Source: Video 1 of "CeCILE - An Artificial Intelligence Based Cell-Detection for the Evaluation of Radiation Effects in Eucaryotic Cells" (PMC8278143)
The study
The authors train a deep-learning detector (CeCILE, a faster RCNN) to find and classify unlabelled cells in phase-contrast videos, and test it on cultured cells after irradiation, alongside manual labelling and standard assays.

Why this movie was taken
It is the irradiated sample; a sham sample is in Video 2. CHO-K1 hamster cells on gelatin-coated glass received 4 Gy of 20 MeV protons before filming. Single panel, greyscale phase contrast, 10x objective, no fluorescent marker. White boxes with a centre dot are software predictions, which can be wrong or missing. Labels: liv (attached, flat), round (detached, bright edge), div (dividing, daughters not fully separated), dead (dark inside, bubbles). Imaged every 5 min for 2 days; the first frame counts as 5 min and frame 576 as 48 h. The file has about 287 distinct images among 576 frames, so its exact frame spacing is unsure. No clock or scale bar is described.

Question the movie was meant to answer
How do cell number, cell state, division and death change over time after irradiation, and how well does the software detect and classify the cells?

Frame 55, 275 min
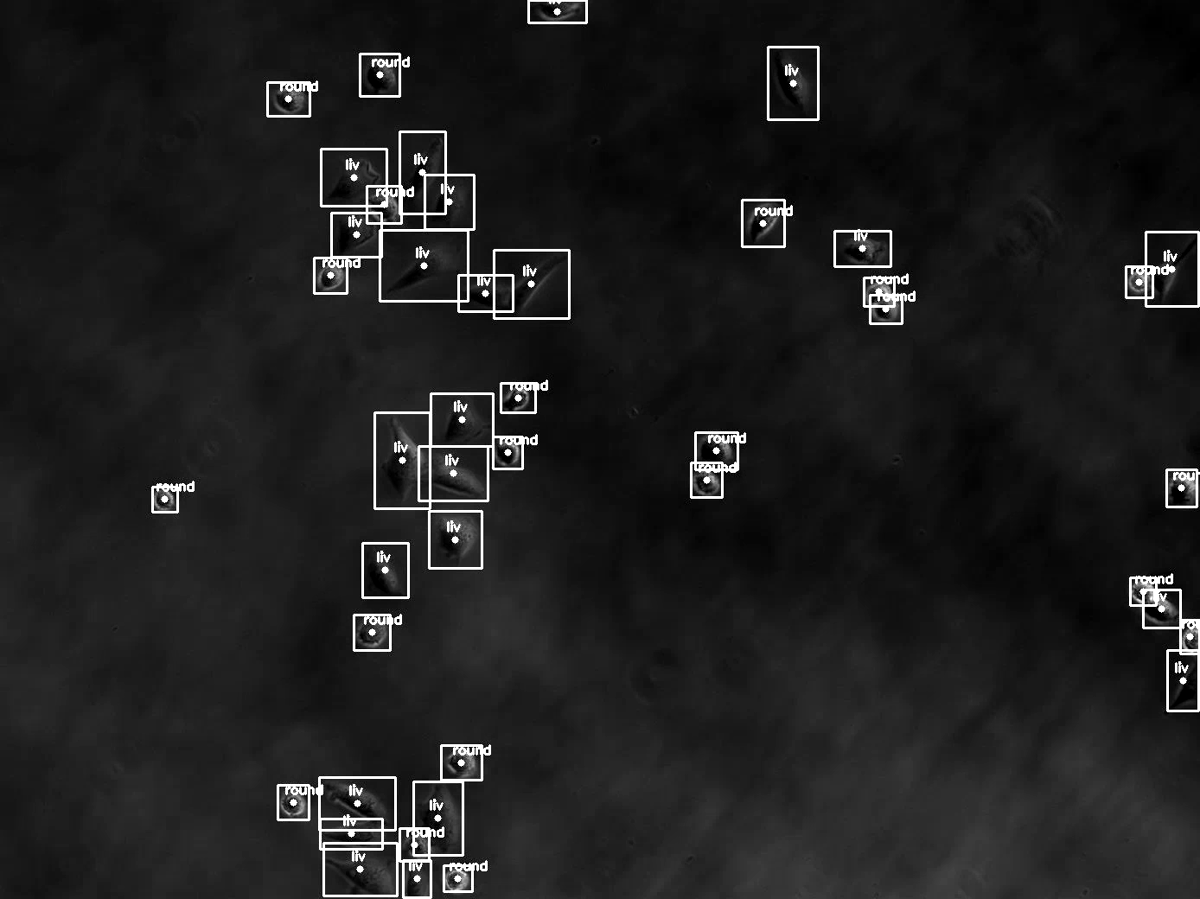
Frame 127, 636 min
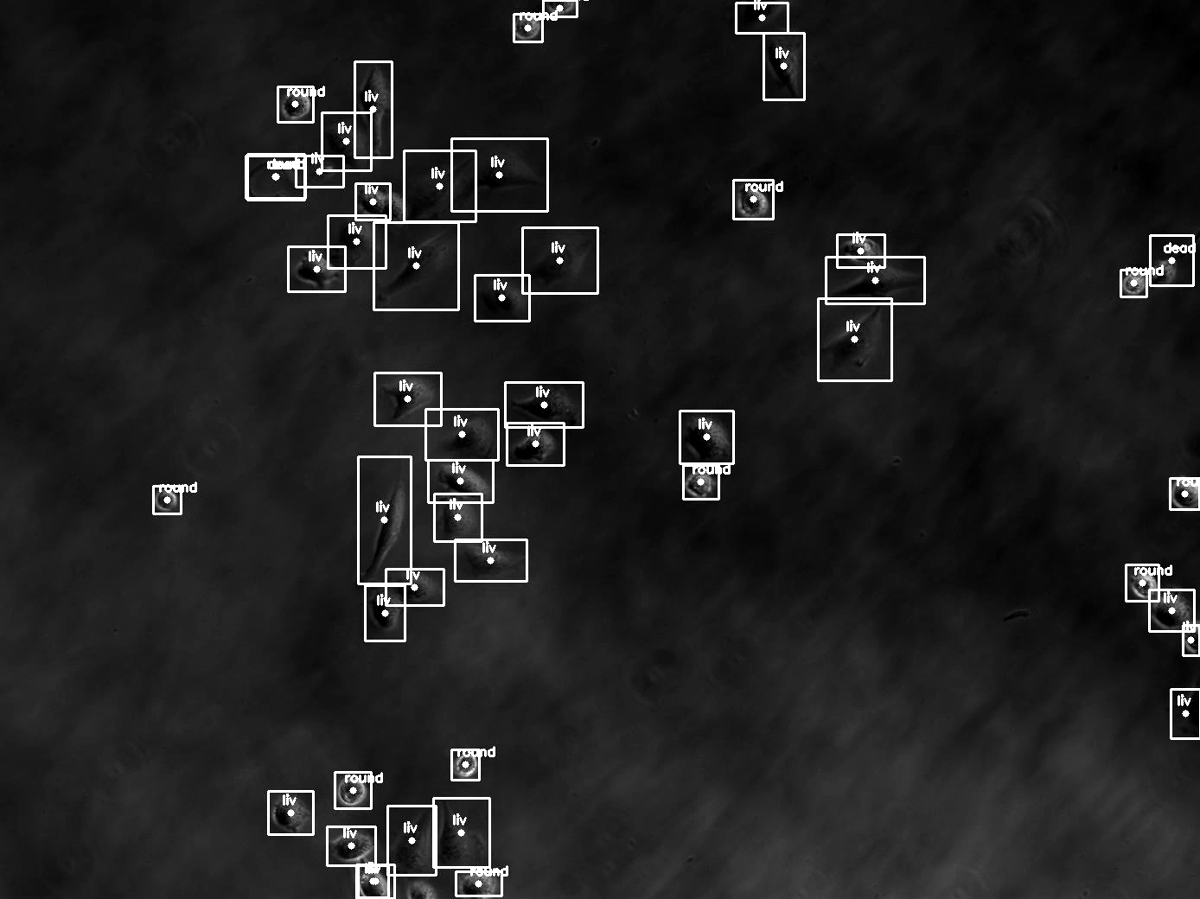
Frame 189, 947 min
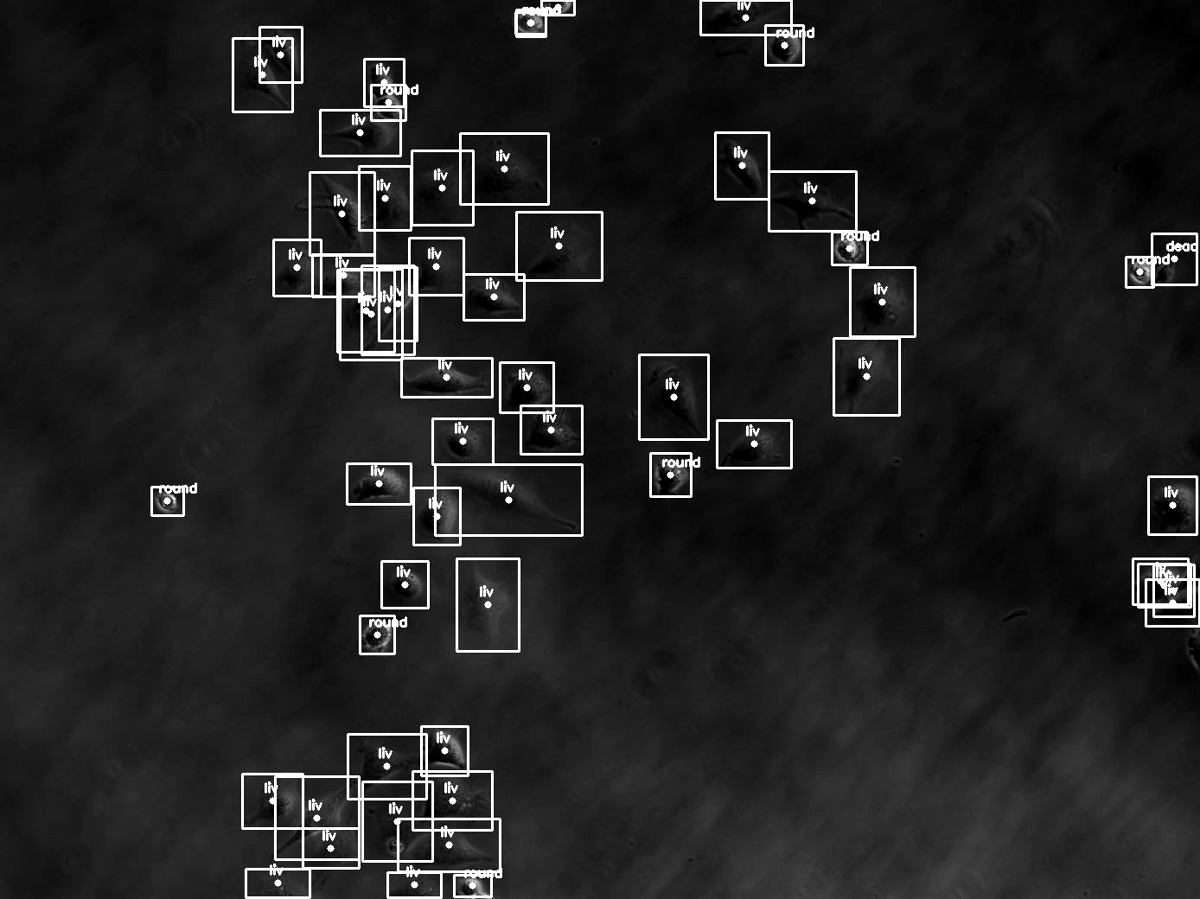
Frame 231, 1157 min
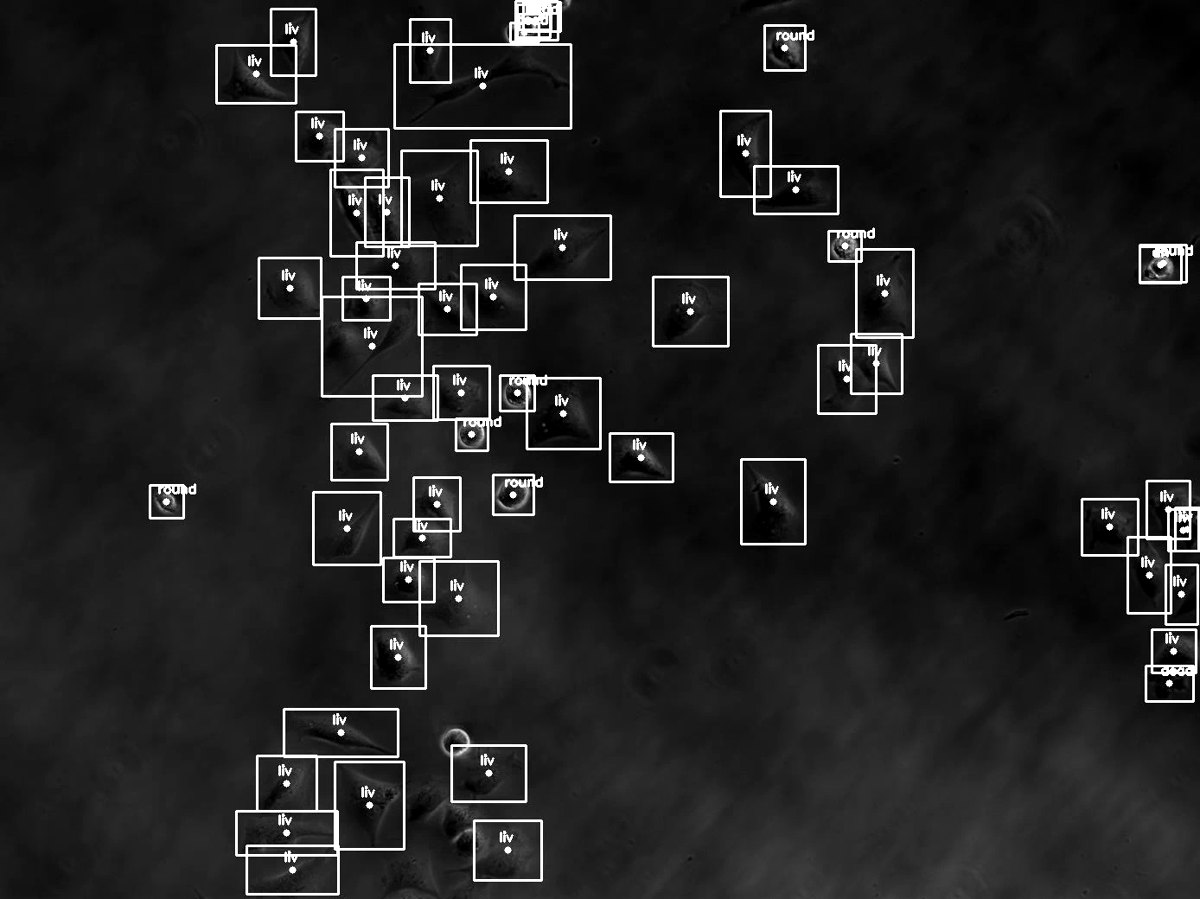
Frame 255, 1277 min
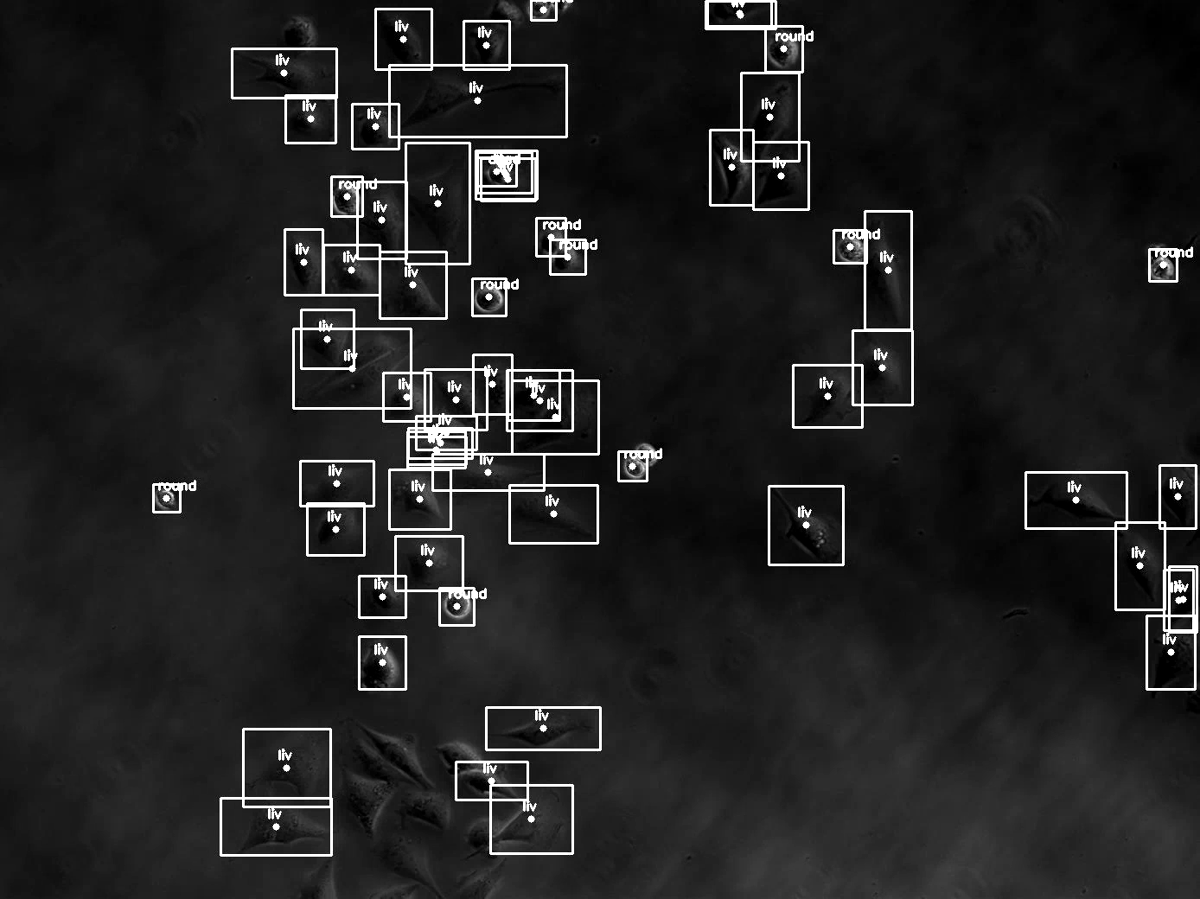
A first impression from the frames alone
A cell-sized empty sac appears beside a fresh division and stays tethered for hours. Seen: a mostly rounded cell becomes two touching bodies at 621 min; by 636 min a thin-rimmed loop lies beyond the left one. It is still attached at 661 and 741 min and smaller by 907. Established: polar blebs at cytokinesis release cortical tension but normally retract within minutes. Inference: a giant polar bleb that failed to refill with actin cortex, or membrane shed by a cell that had been rounded for hours, would explain the place and timing. The link with that division is not noted earlier, and the neighbouring daughter spreads anyway.

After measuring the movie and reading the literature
Drifting debris snags beside a newly divided cell
The thin sac beside one freshly divided cell appears fully formed in a single 5-minute step, in empty space and apart from that cell; it is most likely a floating scrap of transparent film that snagged there and that the daughter cell later reached, pulled and crumpled.

The first reader saw a real object but most likely gave it the wrong origin. A thin, transparent, cell-sized loop does lie beside a new daughter cell from 636 min and remains for about seven hours. Did the dividing cell make it?

The frames around the division argue against it. The round cell first looks double at frame 124. The space to its left is plain background, with no rim in 7 of 7 frames from 120 to 126. At 127 the whole loop is there. About 50 px separate its box from the daughter's, and its strand runs to a bright granule beside a different, upper neighbour. Over the next seven frames the loop's outer edge stays put while the daughter's front moves about 50 px towards it. They meet at about frames 131-134, and only then is the loop pulled about 30 px towards the daughter. A sac growing from the daughter's pole would show the reverse order.

The loop also behaves like a loose sheet. It is open on one side, tilts into two layers at 134-135 and reopens a frame later. From 139 to 172 its position and area barely change. It then folds, partly reopens once, and collapses against the cell; it is not visible at 220. Polar blebs are described as small and dynamic. None of six other divisions checked in this movie, and none of one clear sham division, shows a comparable sac.

A ready source exists. Transparent ribbons or sheets appear for a single frame on empty background at six other frames of this movie and one of the sham movie. Another scrap arrives at frame 66 and stays. Loose film therefore occurs in both samples. The window was gelatin-coated and the medium was exchanged after irradiation, so gelatin film or a dead-cell remnant are reasonable guesses, but the material is untested.

Three gaps remain. The drift itself falls between two frames. No second captured film was found, so this is one event. Whether the daughter engulfs the scrap or merely covers it cannot be told. A sheet pulled out by the upper neighbour, where the strand ends, is the strongest rival at about 8%; rapid shedding by the daughter is about 3%.

The text passages, seven figures and supplement checked in the paper do not mention the object. Its consequence there is small: the software calls it dead or liv for a few frames, a false cell between the sparse hand-labelled frames. The finding is best set aside as debris capture.

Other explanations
1. Giant polar bleb or membrane shed by the daughter, about 3%. For: near the division, about three frames after the cell looks double. Against: full size in one interval, gap of about 50 px, strand leads elsewhere, open folding sheet, 0 of 6 other main-movie divisions. A shed and detachment within 5 min cannot be strictly excluded.
2. Membrane sheet or trailing fibre from the upper neighbour, about 8%. For: the strand and granule end beside that cell, already there before frame 127 with its box edge at x=318-322, so it is the nearer cell. Against: no protrusion into the patch in frames 120-126, and the sheet appears in one step.
3. Splice, compression or detector artefact, about 1%. It persists over about 90 frames and is seen in unboxed frames (131, 132, 136, 137).

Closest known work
Nearest opened: PMC8065111 (passages). Control dividing cells show small, dynamic blebs mainly at anaphase poles; DIAPH1 depletion increases blebbing in phase-contrast movies. Same: phase contrast, polar protrusions at division. Differs: small and attached, not a separate cell-sized sheet.
PMC6695441 (passages): 21 normal tissue cell lines can engulf necrotic cells. Same: non-phagocyte cells handling dead material. Differs: whole cells; engulfment is not shown here.
PMC7177368 (not opened, abstract): membrane patches and giant vesicles prepared from CHO cells. Differs: artificial preparation.
What is left as new: nothing of biological weight; one example of debris capture that the detector briefly counts as a cell.

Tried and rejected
The first arrival screen returned nothing. The second (frames 2-267, both movies) finds the visible ribbon at 61 but not the loop, which boxes cover on arrival; loop presence was measured directly instead. All 87 main and 78 sham candidates were viewed; most are cells or tiny particles, so no debris rate and no irradiated-versus-sham comparison is claimed. A textured object at the top edge was tested as a source and is a cell. In a check, two sham panels (near frames 150-162 and 148-160) were not clear divisions and are left out of the count. The whole-field change at 268 in both movies stopped screening there. Measurements against the reading: the area partly recovers at frame 175, and the strand points to a cell rather than ending free.

